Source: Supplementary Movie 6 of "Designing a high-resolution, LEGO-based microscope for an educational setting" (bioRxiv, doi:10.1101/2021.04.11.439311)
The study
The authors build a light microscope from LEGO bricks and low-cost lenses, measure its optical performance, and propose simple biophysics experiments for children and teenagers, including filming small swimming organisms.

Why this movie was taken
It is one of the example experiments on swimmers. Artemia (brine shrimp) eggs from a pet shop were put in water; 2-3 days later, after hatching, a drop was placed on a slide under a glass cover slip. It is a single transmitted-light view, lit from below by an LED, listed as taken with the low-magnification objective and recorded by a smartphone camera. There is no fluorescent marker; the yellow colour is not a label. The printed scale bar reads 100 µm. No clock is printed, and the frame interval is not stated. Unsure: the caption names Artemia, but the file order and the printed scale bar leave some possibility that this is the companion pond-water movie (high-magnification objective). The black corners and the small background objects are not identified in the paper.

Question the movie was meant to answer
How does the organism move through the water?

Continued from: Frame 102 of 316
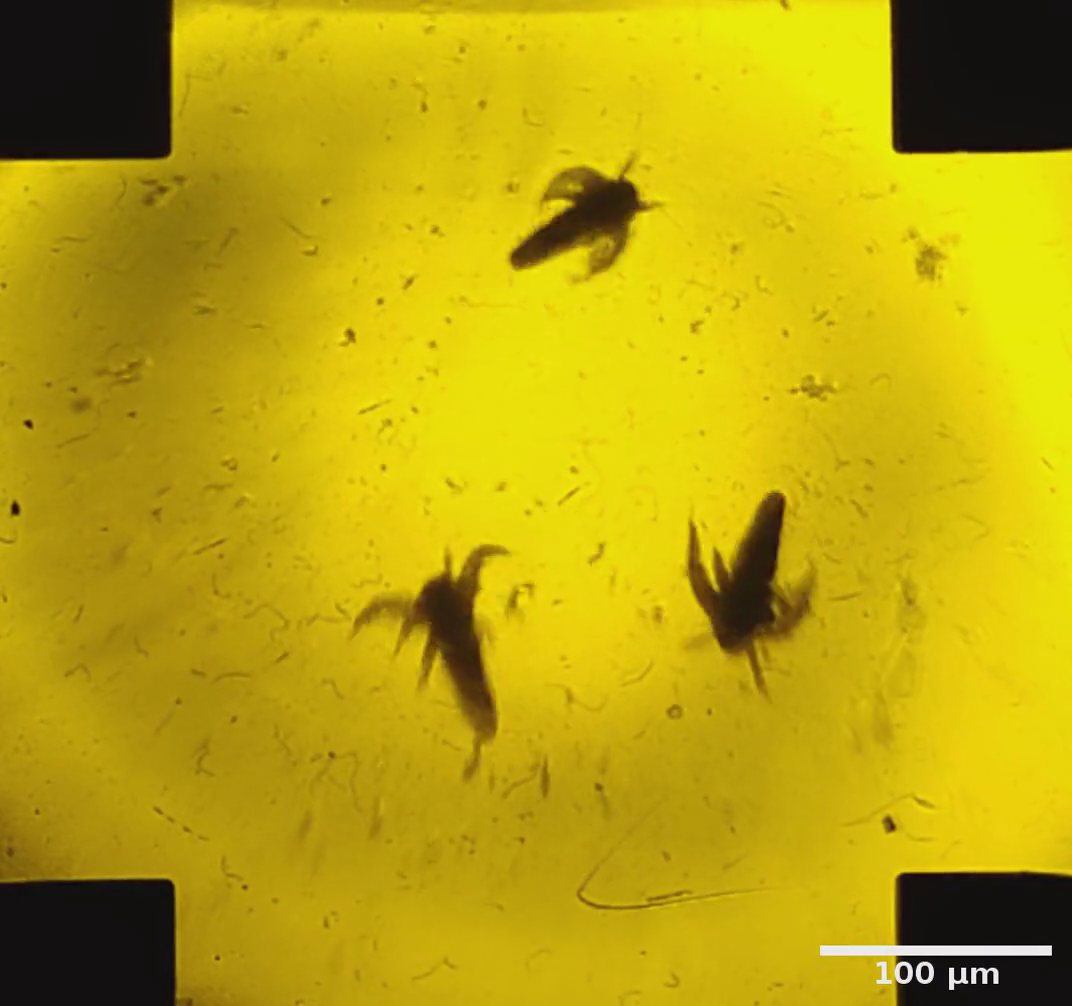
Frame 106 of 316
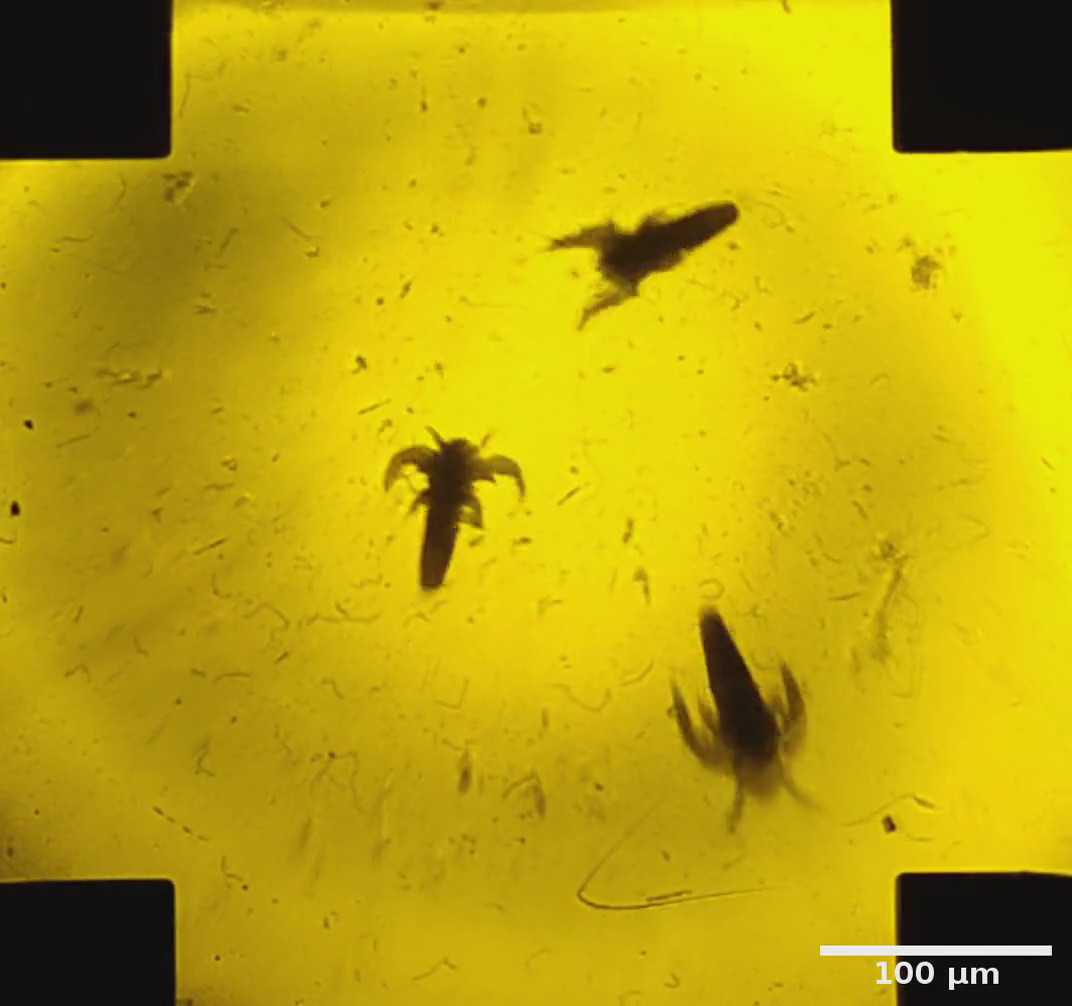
All three larvae keep rowing in pulses, and the lower one shows the slip and the surge clearly. It slips back about a third of a length as its second antennae reach forward, then regains ground with them spread sideways. On the last sweep it lunges about two-thirds of a length. A round particle beside its forward limb does not move: the limb tip passes over it and it is still in place afterwards. It is therefore probably stuck to the glass or at another depth, and cannot trace the water the stroke moves.

The formerly blurred larva, now sharp, shows the three nauplius appendage pairs: short first antennae, curved oar-like second antennae and, behind them, probably the mandibles. It lunges over half a length between limbs-forward and swept-back views.

The far larva makes another about-face, its third in the same clockwise sense since entering, its trunk swinging around a slowly shifting head. Midway, its outer antenna is sideways while the inner lies back, supporting left-right asymmetry. But a stronger outer sweep is not directly visible; delayed inner recovery or an unsampled beat could explain this pose.

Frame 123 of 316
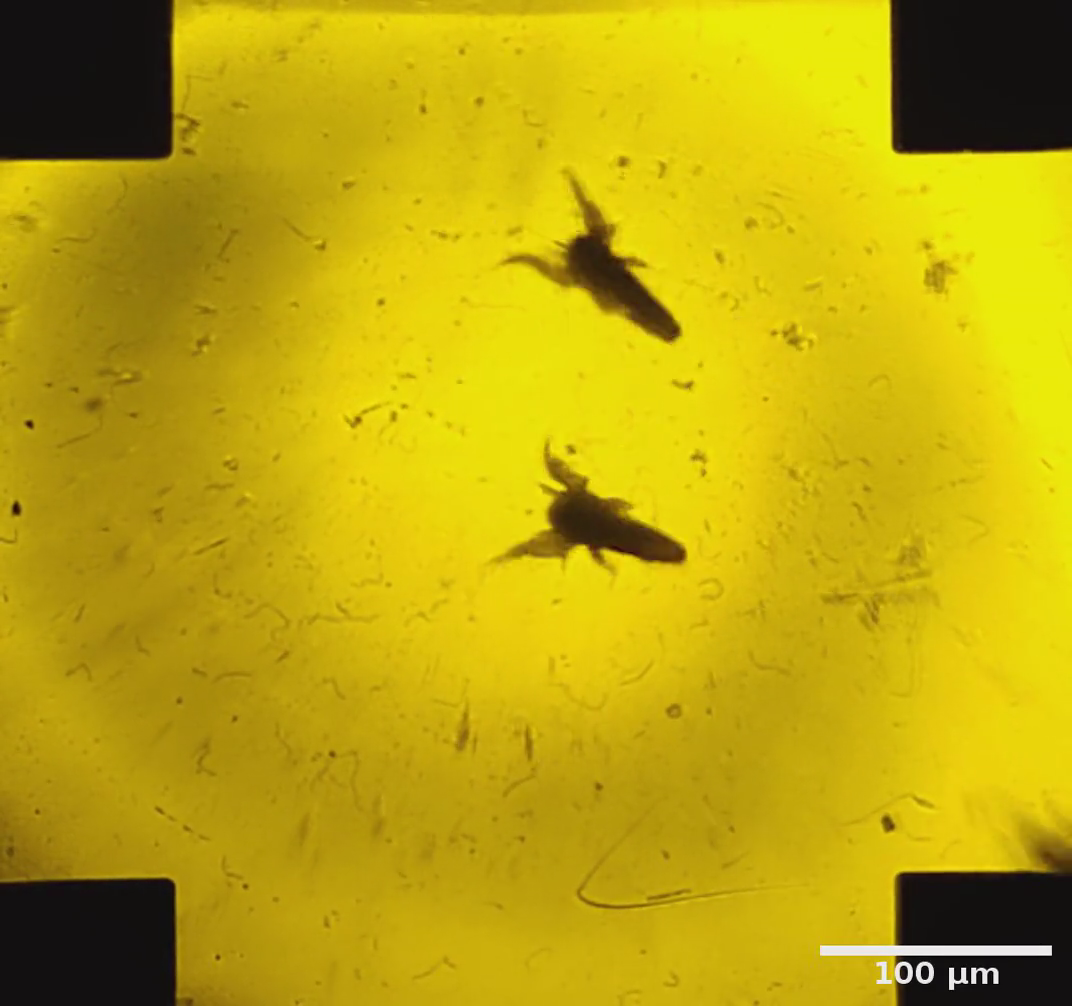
Two larvae are now looping rather than travelling, so their steering has a bias that lasts over many beats. The far larva turns clockwise through a full circle and roughly a sixth more, while the mid-field larva turns about three-quarters of a circle in the same direction; each moves its head around a loop about a body length across. The far larva's earlier about-faces went the same way, so it has turned about 2.6 circles since entering without a sustained reversal. Its errors add up rather than cancel.

Midway round, the far larva has its outer second antenna swept back while the inner one reaches sideways, as uneven rowing predicts. The mid-field larva, however, keeps turning through poses with both antennae forward or both curved back, so small differences in timing or bristle spread probably suffice, or the uneven beats went unsampled. A loose fibre well away from them also rotates the same way, so background flow may contribute, but it turns much less than either larva.

The third larva, which had been turning anticlockwise, blurs as it rows out head-first; the new blur near its exit may be the same animal lingering there.

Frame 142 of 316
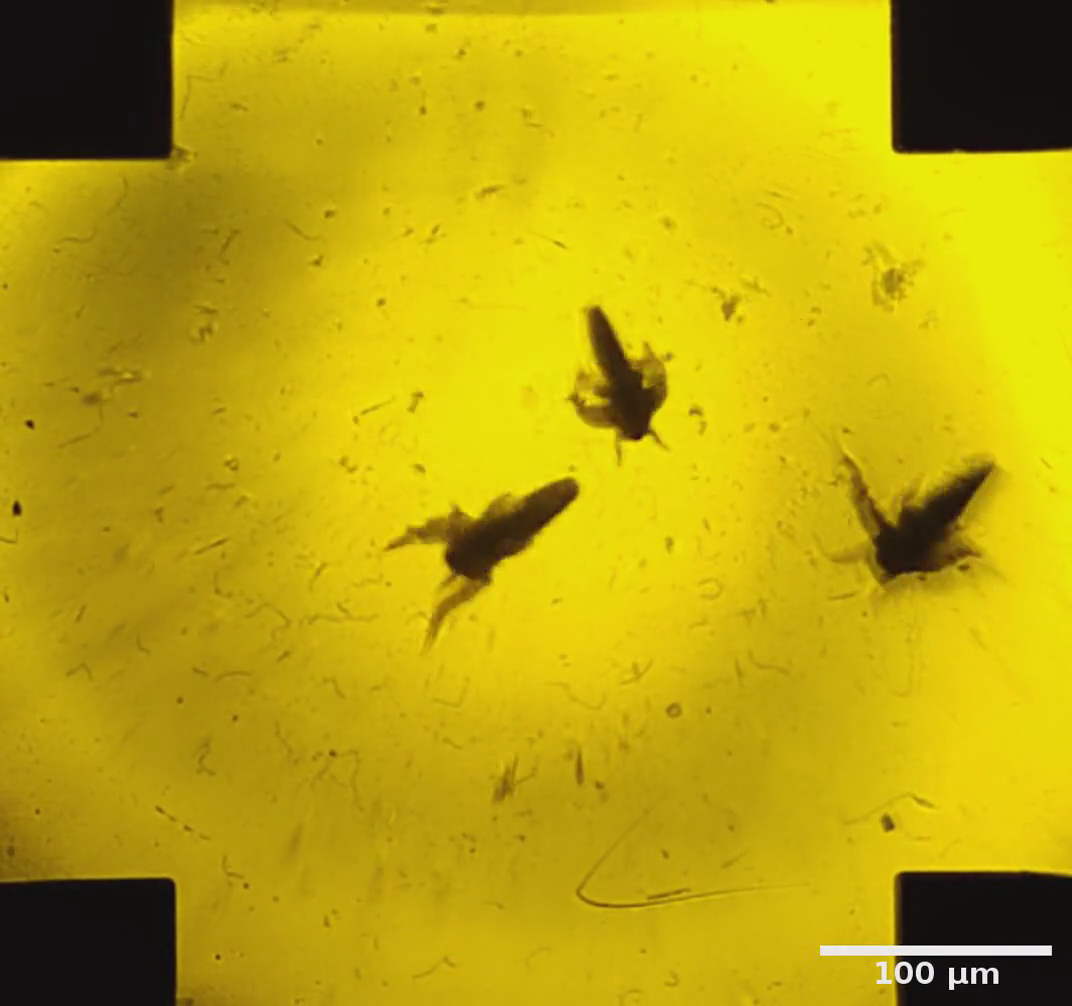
The two larvae keep looping clockwise, so their turning bias outlasts many beats. The larva that began on the far side turns about 1.8 circles more, while the one that began in mid-field turns about two-thirds of a circle. They exchange places as they pass, so the faster turner is now the one nearer mid-field. Their limbs cross, but both were already turning, so contact did not start the looping. Their different rates suggest that each animal has its own stroke balance.

The faster larva again has its outer second antenna curved back while the inner one reaches sideways, yet it also turns between views with both swept back almost evenly. Brief or subtle asymmetry therefore remains the likely cause; why it persists is not visible.

Loose clumps on opposite sides of the pair drift slowly in opposite directions, against the sense of their turning. This weakens my suggestion that background flow helps rotate them, and fits water being pushed backward by the oars.

A third larva rows in head-first, probably the earlier blur at that edge. A loose fibre in its path tilts, then disappears from its place, probably stirred away.

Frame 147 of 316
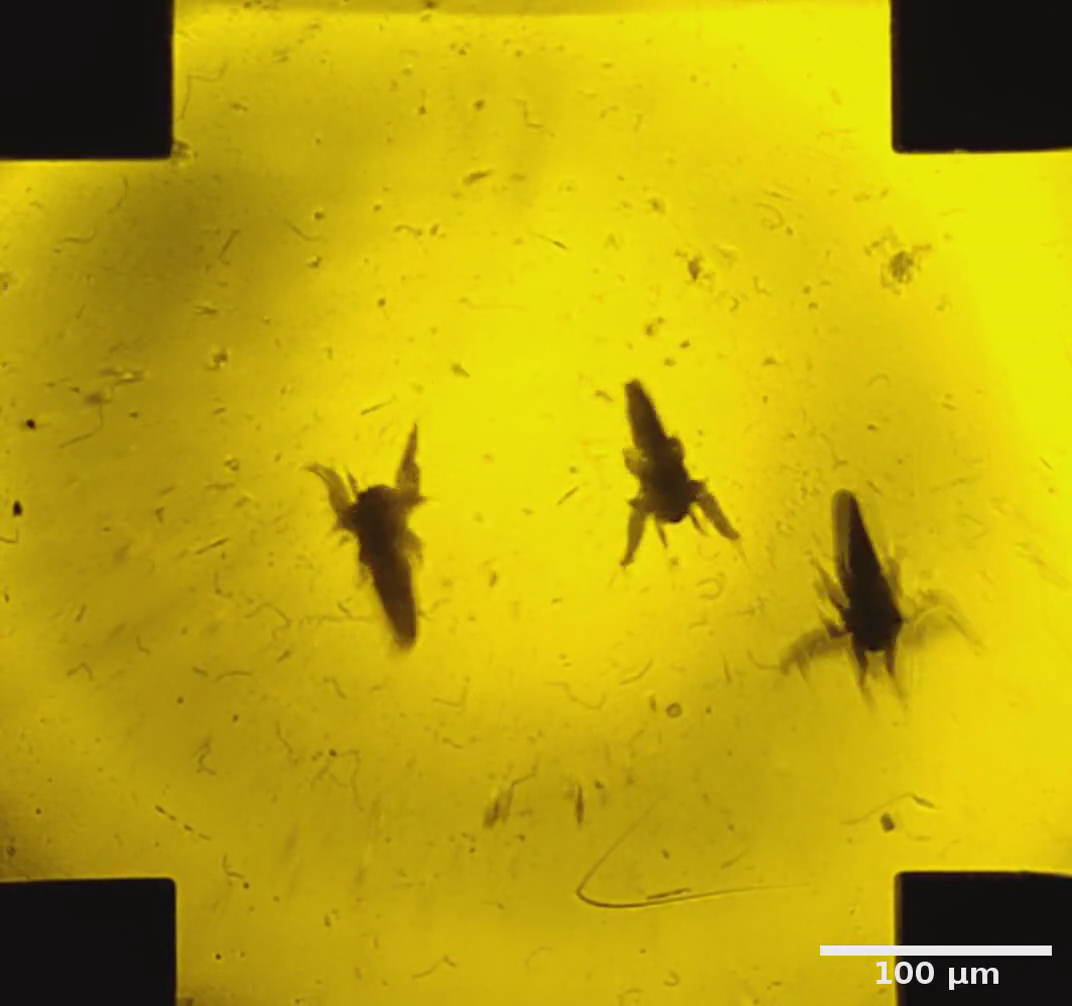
The larvae no longer share a turning bias. The faster clockwise larva, now nearer mid-field, keeps turning by roughly 110°, its trunk swinging around a slowly moving head. The third larva veers about 60° anticlockwise, and the larva on the far side stops looping to row nearly straight, wobbling by about 15°. Each animal therefore probably sets its own stroke balance, rather than being turned by shared flow. The far-side larva's antenna tip nearly meets the turning larva's trunk, so contact may add to that turn, but the turn had begun long before.

Beats stay costly: the far-side and third larvae lunge about half a length on a back-sweep and slip back about a sixth to a quarter as the limbs reach forward. Specks at the far-side larva's antenna tip apparently end up behind its trunk after one lunge, again consistent with limbs driving water rearward. The turning larva seems to advance in bursts with near-pauses, but the pauses fall in intervals that capture less motion throughout this part of the movie, so they need not be its own rhythm. Its antennae are never caught fully swept back, so its power strokes were probably missed between samples.

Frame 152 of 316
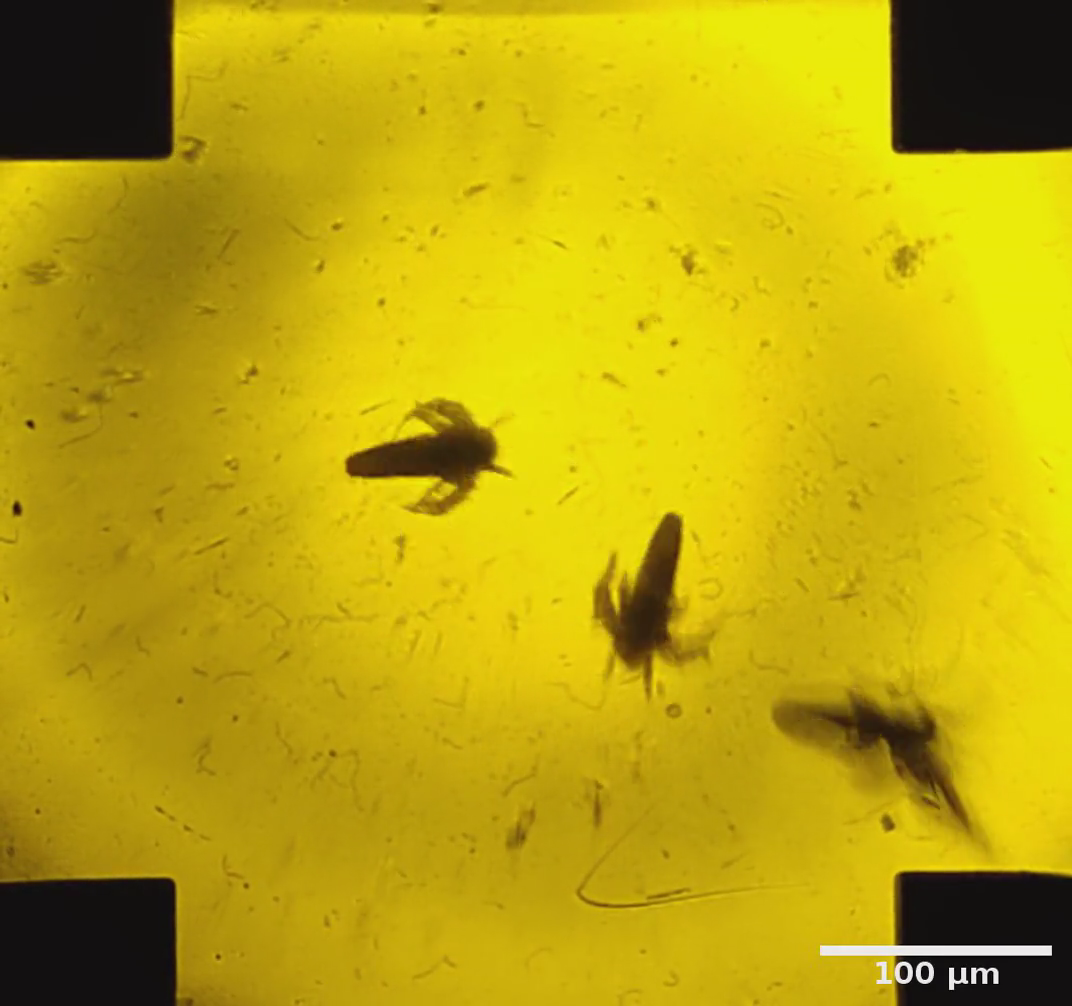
The larvae keep setting their own courses. The one facing away from the others turns through about a quarter-circle, while the outermost turns some 75° in the opposite sense and the middle one only wobbles by 15–30° as it advances.

The first larva tightens its turn over several views and still gains ground, so this is a rowed curve rather than a pivot. It ends with both second antennae swept back almost evenly. The middle larva ends with one antenna along its trunk and the other sideways, yet hardly changes heading then, so one pose is a poor predictor of turning.

The outermost larva lunges about half a length on a back-sweep, then slips back nearly a third as an antenna reaches forward and its body swings by about 30°. Its trunk blurs and its limb pairs no longer look symmetric, so it is probably rolling or tilting in depth. Its neighbour's antenna tip comes close to its trunk earlier, but little turning follows at once, giving no support for contact as the trigger.

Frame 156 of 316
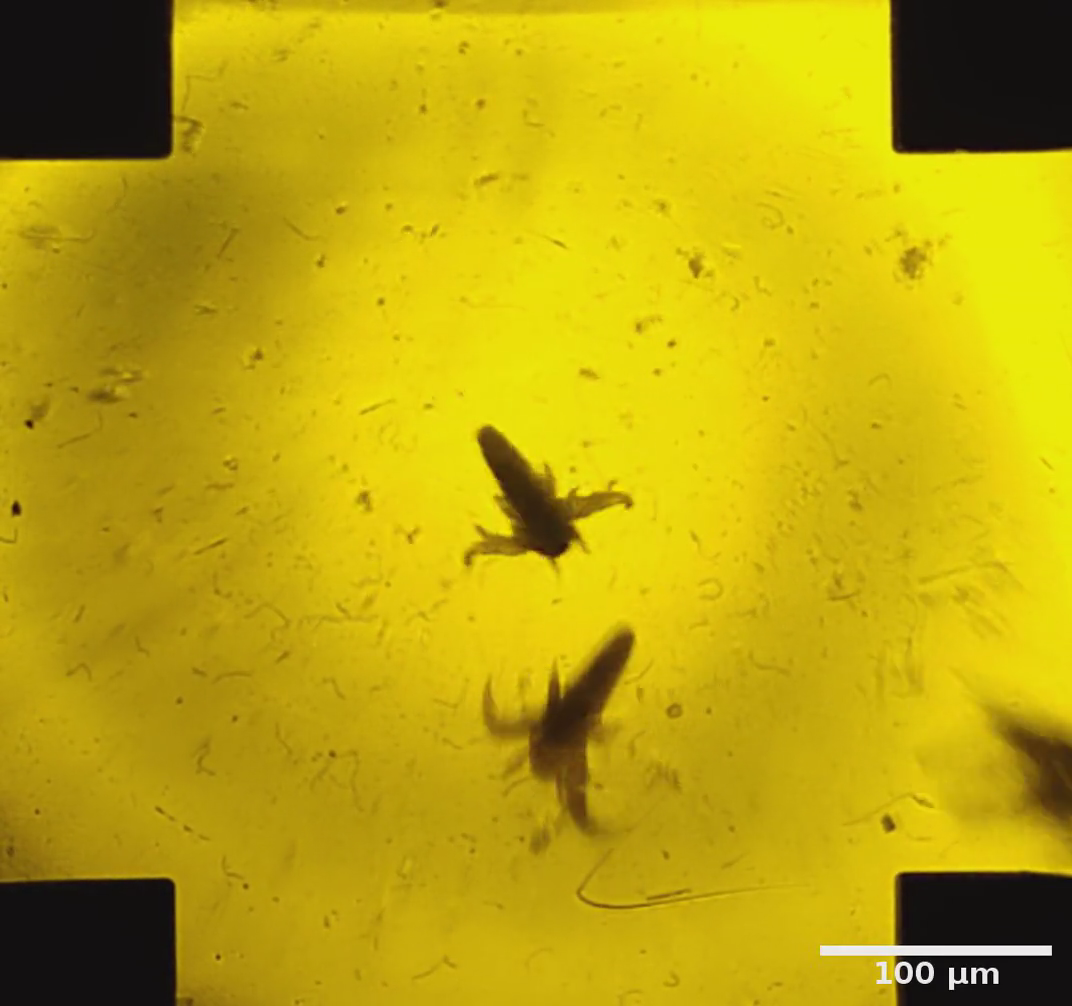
The three larvae still row in separate directions, and the former loner shows how a turn is built into ordinary rowing. It swings about 70° toward the near edge. The largest step, roughly 30°, comes as it lunges about half a length with both second antennae swept back almost evenly. It slips back about a quarter of a length as they point forward, yet keeps turning, so rotation is not confined to visibly uneven power strokes. Only at the end do the sides clearly differ, with the outer antenna farther forward than the inner.

The middle larva veers less, by 15–20°, and gains nearly a body length despite slipping back about a fifth on recovery. A loose fragment ahead of it ends up aside and somewhat rearward, probably driven by the nearer antenna or its flow. The round particle stays put although an antenna tip overlaps it, so it probably lies at another depth or sticks to the glass. The outermost larva rows out head-first, still blurred.

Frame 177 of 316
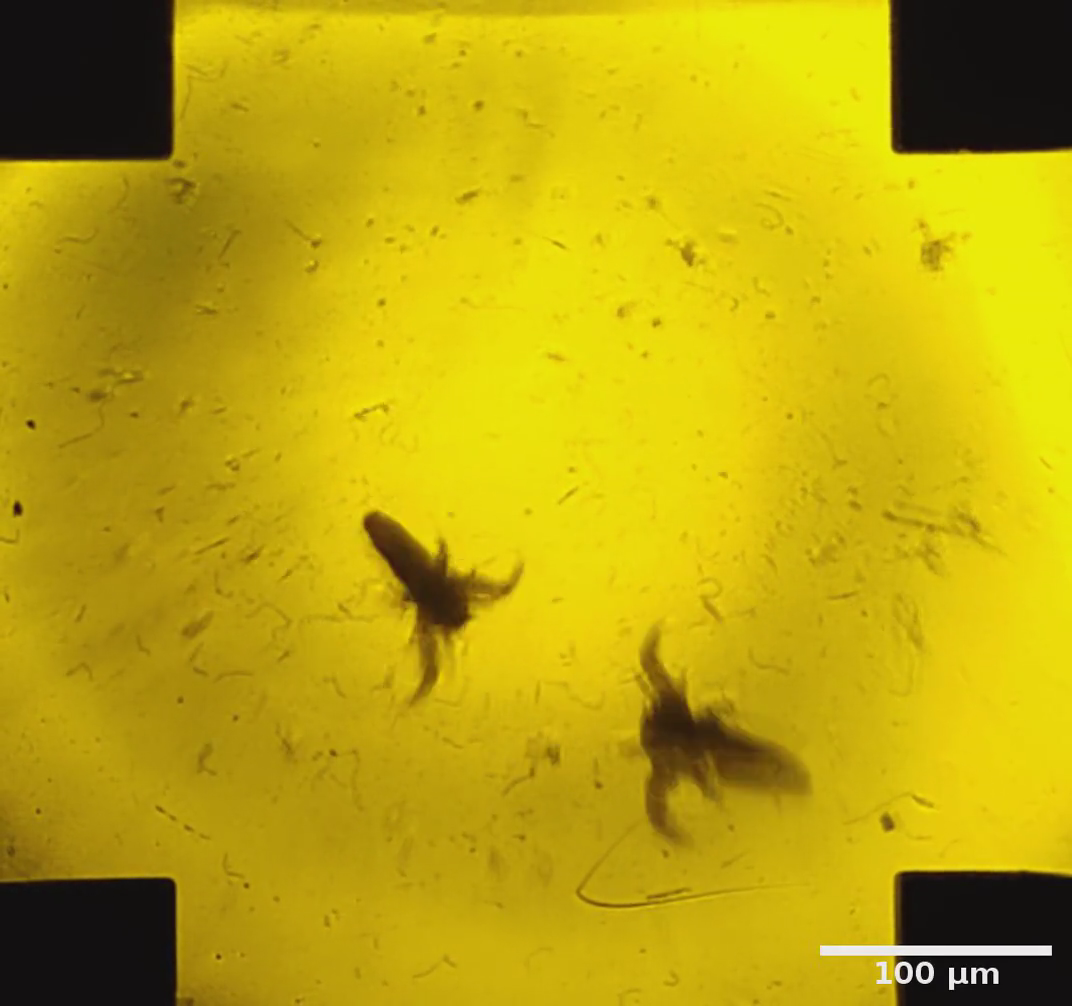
One of the two remaining larvae has never stopped looping, and the other now joins it again in the same clockwise sense. The persistent looper turns about 1.4 circles and its neighbour about 0.8, both tracked through their close pass. The looper also kept turning clockwise while its neighbours took other headings, so only the neighbour's straight spell was temporary. The third larva has rowed away.

The looper's antenna tip overlaps the neighbour's trunk tip in projection, and both then swing by roughly 100°. Contact may have helped, but the first was already turning and keeps turning after they part, so its own strokes probably sustain the loop. Its second antennae are swept back almost mirror-symmetrically midway through, with the short first antennae pointing forward, so visible asymmetry again misses much of the steering. Its last half-turn is continuous over several frames, and its loops stay about a body length across.

Loose clumps beyond the pair drift only slightly, some against the larvae's turning, so bulk flow is an unlikely driver. The larvae sharpen and blur in turn, probably because they change depth or tilt.

